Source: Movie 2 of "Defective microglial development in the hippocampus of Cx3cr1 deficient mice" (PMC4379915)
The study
The authors compare microglia in acute hippocampal slices from Cx3cr1 +/GFP mice (controls) and Cx3cr1 GFP/GFP mice (lacking the fractalkine receptor) over the first postnatal weeks, examining their shape, potassium currents and response to ATP.

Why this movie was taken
Movies 1 and 2 accompany the tracking of single microglial processes, apparently in the second postnatal week. Microglia express GFP; the display is in false colour, apparently from dark blue (dim) to red (bright). Single-panel widefield view, 40x objective, stratum radiatum. A pipette in the centre of the field gives a 100 ms puff of 3 mM Mg-ATP. The methods state one image every 10 s for 50 min, but the file has 400 frames, so its exact timing is unsure. The printed label is a playback label and frame number, not a clock. No scale bar. The caption gives no genotype; by order it may be Cx3cr1 GFP/GFP, but this is unsure.

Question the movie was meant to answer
How do microglia and their processes behave over time around a local ATP source, and does this depend on the fractalkine receptor?

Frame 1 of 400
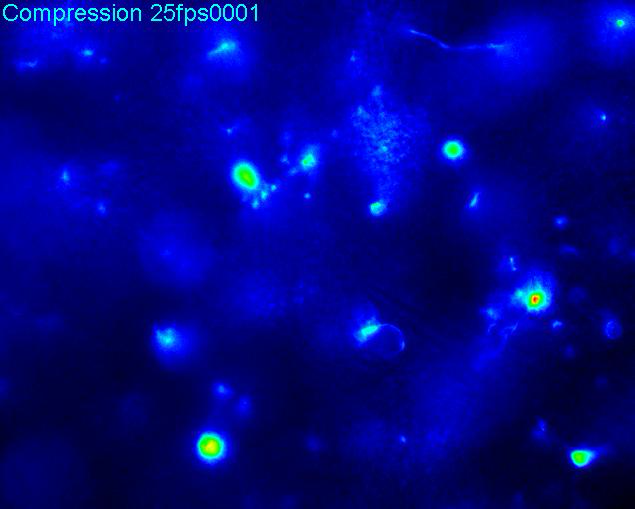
Microglia, the brain's resident immune cells, are still settling the stratum radiatum in these early postnatal weeks, among pyramidal-cell dendrites and maturing synapses. GFP replaces one or both copies of Cx3cr1 and fills the cells, so it shows their shape rather than receptor activity. Microglia normally sample tissue with motile processes. In other work, ATP from damaged cells acts largely through P2Y12, a Gi-coupled receptor, steering actin-driven process growth up the gradient, while neuronal fractalkine acting on CX3CR1 tunes microglial behaviour. A brief ATP puff imitates focal injury here, asking whether processes still find the source, and how well without CX3CR1; this cell population's genotype is uncertain.

At present the microglia are scattered, and no ring of processes converges on the central region, so this looks like the baseline or the moments just after the puff. Several cells show compact, bright bodies with few visible branches; that may be immaturity or slicing stress, though widefield blur hides thin processes. One near the centre bears a thin curved extension almost closing a loop, possibly membrane wrapped around a neighbouring cell body or debris, or an early phagocytic cup. Another cell, to its right, carries short, curled processes, and a long slender process near the upper edge shows that extended arms exist already.

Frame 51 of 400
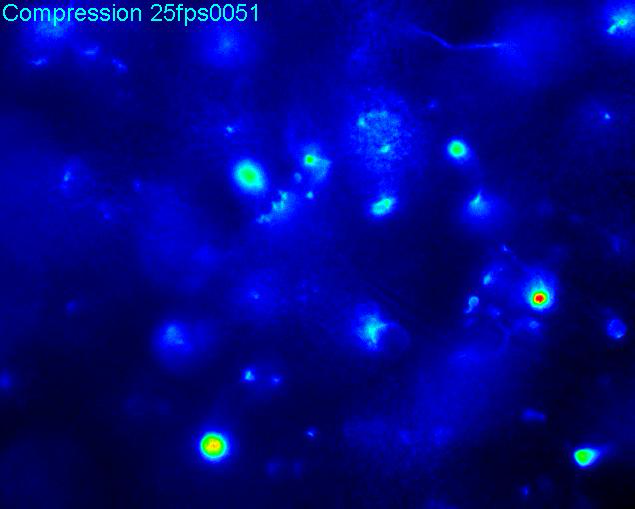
Microglia around the centre now appear to be steering processes inward while their cell bodies stay put, the expected early response to a local ATP source. The bright cell to the right of centre is quickest: its leading tip closes about a fifth of its distance to the middle, changing from a curled arm to a ruffled, star-like tip, then a small cup, a fork and a loop. Process tips from the lower left also advance centrally, and those beside the oval cell at upper left shift the same way. The bodies share only a slight drift, opposite to the right-hand cell's tip movement, so tissue movement cannot explain convergence from several sides.

Gi-coupled P2Y12 signalling is probably driving local actin assembly, with the changing tips testing directions as they advance. No ring has closed yet. The curved extension near the centre dims while its base broadens, but its outline can still be traced, so the membrane may be folding or leaving focus rather than withdrawing; nothing yet shows a phagocytic cup closing. Genotype effects cannot be judged from this movie alone.

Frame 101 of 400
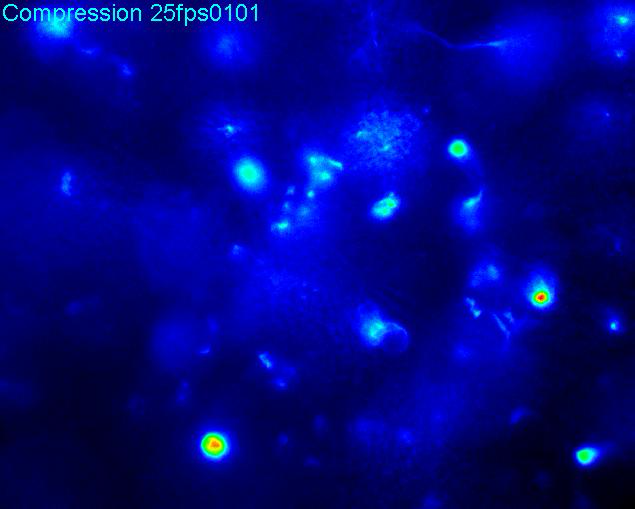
Microglia are still sending processes toward the ATP source from several sides while their brightest cell bodies hold position, so the response remains process chemotaxis rather than cell migration. The lower-left tips join briefly into a bent arm and step further inward, and the lowest tips beside the oval upper-left cell also move toward the centre. Progress is uneven: the right-hand cell's leading tip keeps folding and forking with little net advance, and the process above the centre opens into a cup and then rounds up again. Such tips are probably balancing actin-driven protrusion against retraction as they read a weakening or relayed purinergic signal.

The central region remains open, with no closed ring. The curved extension below it fades and re-forms repeatedly, ending as a nearly complete loop. It may be a ruffle or membrane probing a rounded neighbour, but no engulfment is shown.

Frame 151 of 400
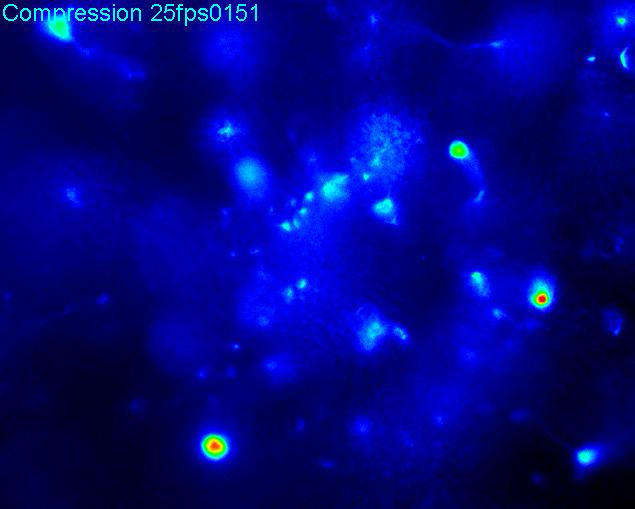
Microglia are now concentrating process tips around the ATP source, and the response has become more regional. Beside the oval upper-left cell, scattered tips sharpen into a row of beads, while the broader process above them shifts down toward the centre. On the lower-left side, a faint patch brightens, forks and resolves into two tips closer to the source than the row, probably ends growing up into focus from deeper branches. The brightest bodies still hold position, so recruitment remains process-based. Bulbous tips fit actin-rich endings that slow and swell as they near the source, though bead-like spots could also be branches crossing the focal plane.

Other arms differ: the right-hand cell's forked tip shrinks while a neighbouring process rounds up and edges inward, and the process ending above the centre turns one pointed corner toward the middle. The nearly complete loop folds into a short hook, returns as a faint outline and ends as a bright hook again; such repeated folding favours a motile ruffle over a phagocytic cup. The ring remains open, especially on the right.

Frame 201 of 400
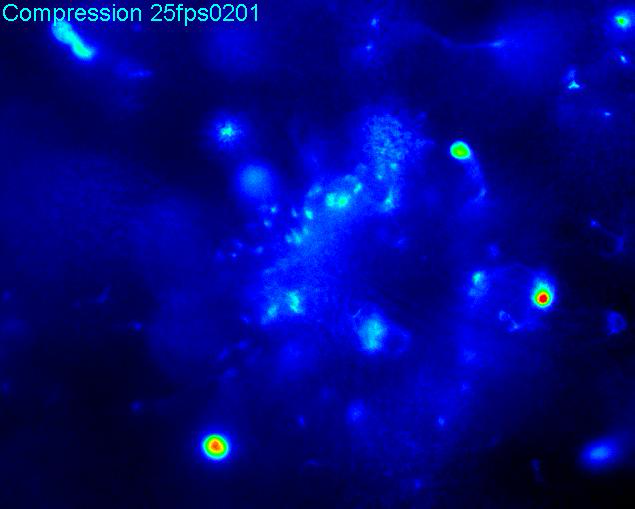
Microglia have joined their separate process tips into a beaded front along one side of the ATP source. The row beside the oval upper-left cell creeps inward, more tips gather behind it, and haze from endings outside the focal plane strengthens between it and the lower-left cluster. That cluster breaks up and re-forms without net advance, so individual endings turn over while the front persists, probably as actin growth and retraction balance near the source.

The process ending above the centre frays and merges with the beaded band. Farther out, an upper-right process reaches inward with a star-shaped tip, and the upper-left corner cell elongates toward the centre, shifting its bright cytoplasm into a thick arm. This could begin body movement. The lower-right cell does the reverse: late in this interval its compact bright part elongates, dims and shifts away from the source toward a blurred mass behind it, either withdrawing or leaving the focal plane. The brightest bodies stay in place.

The right-hand cell's arms outline a thin loop without advancing, so the ring stays open there. Uneven ATP spread or few available processes could explain this.

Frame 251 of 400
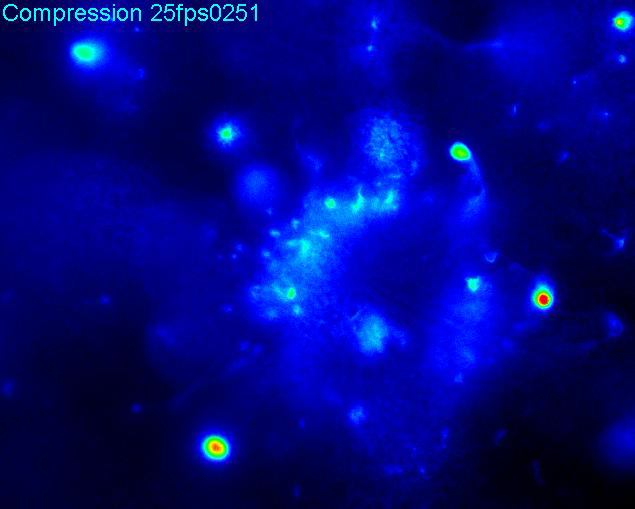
Microglia are consolidating their beaded front into a thick, nearly continuous crescent, and a second arc is starting on the side that had stayed open. The lower-left cluster fuses with the row above it and stragglers behind thin out. The crescent's sharp inner endings hardly advance, while out-of-focus GFP spreads ahead of them, so growth toward the source may continue at another depth. Tips in this plane perhaps stop where they meet one another or a spent gradient.

On the right, diffuse GFP builds up below the leading tip, probably from processes gathering out of focus, so the weak response there looks late rather than absent. Meanwhile the right-hand cell's lower arm shrinks toward its body, while its upper tip persists and the small ending above flares into a cup; growth and withdrawal coexist.

The upper-left corner cell draws its outer end into the part nearest the source and rounds up. This strengthens the case for body movement by rear retraction, though a focus shift could contribute. The lower-right cell goes the other way, blurring outward until only haze remains at its old neighbourhood's edge, so not every cell body takes part or stays put. The central space remains unfilled.

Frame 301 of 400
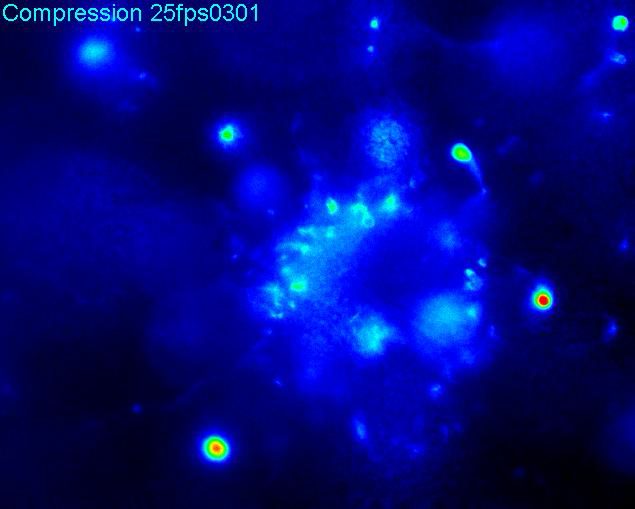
Microglia are closing in on the side that responded late: two out-of-focus gatherings of GFP-filled membrane now border the ATP source on the right. Below the right-hand cell's leading tip, an elongated haze draws together, brightens and shifts inward as a rounded mass, while a smaller patch below the tailed upper-right cell also moves toward the centre. This supports late recruitment there, probably by processes bundling at another depth, although a cell body entering from below could look similar.

The right-hand cell's leading tip splits into small beads and loops without advancing, so exploratory remodelling continues beside collective inward movement. Across the source, outer beads thin or step inward and haze spreads toward the lower central patch, making the crescent more compact and slightly deeper, so its reach has not stopped completely.

The upper-left corner cell shifts slightly centrally but dims and blurs; migration and loss of focus cannot be separated. Most bright bodies stay put. The dark central space has narrowed but remains unfilled.

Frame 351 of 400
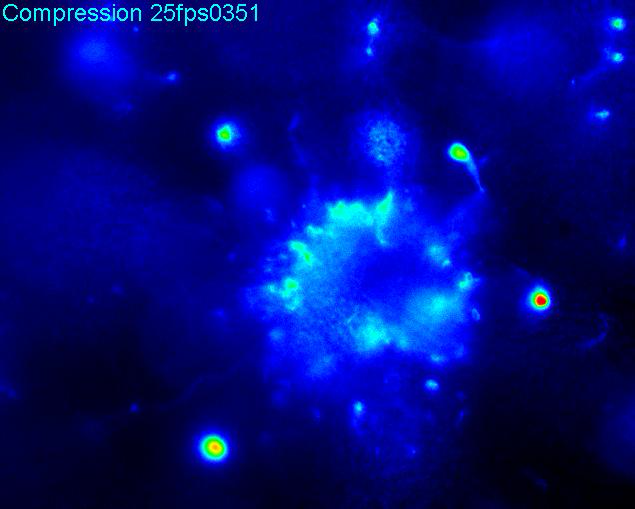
Microglia have nearly surrounded the ATP source with process endings, turning the crescent and the late right-hand gatherings into one uneven ring. The beads along its upper edge fuse into a thick band, and one there stretches into a spike before sending a thin hooked arm into the open centre. Inward growth can therefore still resume, which argues against a fully spent gradient; endings already there may be releasing ATP, though that is only a guess.

The small right-hand patch sharpens into a beaded tip, supporting late arrival of processes from another depth. Below it, the rounded mass spreads and links with the lower central patch, fitting a bundle of processes better than a cell body, though not proving it. Stragglers below also step inward, while the right-hand cell's tip reshapes without clear advance.

The upper-left corner cell now blurs with little further displacement, while a small bright tip ahead of it moves about one body width toward the centre. That tip may be its leading process, with the body stopping or sinking out of focus; the earlier rear retraction still favours some body movement. The core remains unfilled.

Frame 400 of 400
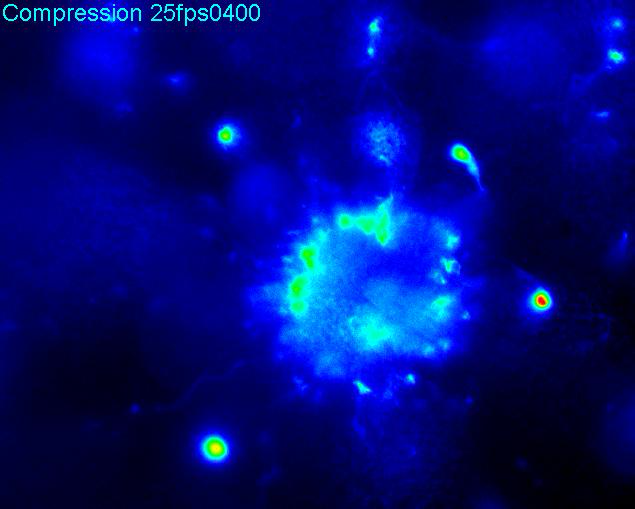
Microglia end the movie with a compact, nearly closed ring, and their processes are still moving inward. Along the crescent, beaded endings merge into a few thick, bright clumps, as expected if tips pile up and swell where they stop. The hooked arm shortens while the band thickens toward its base, so it either retracted or was absorbed by the advancing front.

The right-hand cell's leading tip, long stalled, now steps inward as a ruffled, beaded ending, and the stragglers below also close in. Below that tip, the rounded mass disperses into haze reaching toward the core while a distinct bead sharpens at its outer side. This further favours bundled processes over a cell body.

The core has narrowed and grown hazier but is not filled by sharp endings. The two brightest bodies stayed put throughout, so process chemotaxis dominates, but not every cell stayed: the upper-left corner cell drew in its rear and shifted centrally before blurring, and the lower-right cell faded away from the source. These cells keep directed motility, but without a confirmed genotype or matched control, CX3CR1's contribution cannot be judged.

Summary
Microglia detect extracellular ATP, in other slice work through Gi-coupled P2Y12 and actin assembly (PMC7769883), and steer processes up its gradient. Times are uncertain: 400 frames span about 50 min, or about 67 min at 10 s per frame. At frame 1 the GFP-filled cells are scattered and the centre is open. By frame 51 the right-hand cell's leading tip has closed about a fifth of its distance to the centre, then stalls. By frame 101 (about 13–17 min) tips approach from several sides, folding and forking as they advance. By frame 201 (25–33 min) they form a beaded front on the left of the source, while the right stays sparse. By frame 301 (38–50 min) that front is a dense crescent and GFP-filled endings have gathered on the right, probably bundled processes from another depth. At frame 400 a nearly closed ring of thick, merged endings surrounds a narrowed, hazy core that sharp endings have not filled. GFP signal around the source rises steadily throughout while the surrounding field dims, as inward redistribution of processes would produce, although bleaching and focus also affect the surroundings. The two brightest bodies hold position, so process chemotaxis dominates. The upper-left corner cell retracts its rear and shifts centrally, and the lower-right cell fades away from the source between frames 176 and 251.

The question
The movie answers the question partly. It clearly shows microglia sending processes toward the local ATP site: scattered at frame 1, advancing by 101, a one-sided front at 201, late right-hand recruitment at 301 and a nearly closed ring at 400. The response is gradual, uneven and mainly process-based. Without a pre-puff baseline or vehicle puff, it cannot prove that ATP, rather than pipette damage, is the only attractant. In the companion movie 1, endings converge from opposite sides and condense into one compact, bright mass by about frame 145, whereas this ring is still open at frame 400. That difference would fit slower convergence here, but it compares single slices of unconfirmed genotype and frame timing, and the movie 1 endings start closer to the source. It therefore does not establish a role for the fractalkine receptor. Other work is mixed: cortical microglia lacking CX3CR1 extend processes toward a laser lesion somewhat faster (PMC13476746), while process convergence on dendrites after seizures falls without it (PMC5237828). If the present cells lack CX3CR1, directed motility survives without it, but speed or efficiency could still differ.

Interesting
First, endings still move inward at frame 400, long after a 100 ms puff. Cells may relay the signal by releasing ATP, or damaged tissue may keep leaking it. I am confident of the persistence, not the cause. Adding apyrase or a P2Y12 blocker late, imaging an ATP sensor and puffing vehicle would separate these.

Second, the right side is among the first to respond but the last to gather mass: the right-hand tip moves by frame 51, stalls, and bulk GFP arrives there mainly after frame 220, long after the left front. Detection is therefore early and recruitment late, perhaps because few cells or branches are available there, because of depth, or because the ATP plume is uneven. The delay is fairly sure in this plane; two-photon stacks with dye in the pipette would test why.

Third, cell bodies behave differently. The oval upper-left cell blurs steadily from the first frames and shifts slightly centrally, while a small star-shaped neighbour sharpens from about frame 51. A slow focus drift could do both if the cells lie at different depths, so the oval cell's fading is no proof of movement. The corner cell is a better candidate for migration, because its rear edge visibly closes up toward its front between frames 201 and 251; confidence is moderate. Tracking bodies in three dimensions against a stable neuronal or vascular label would distinguish these.

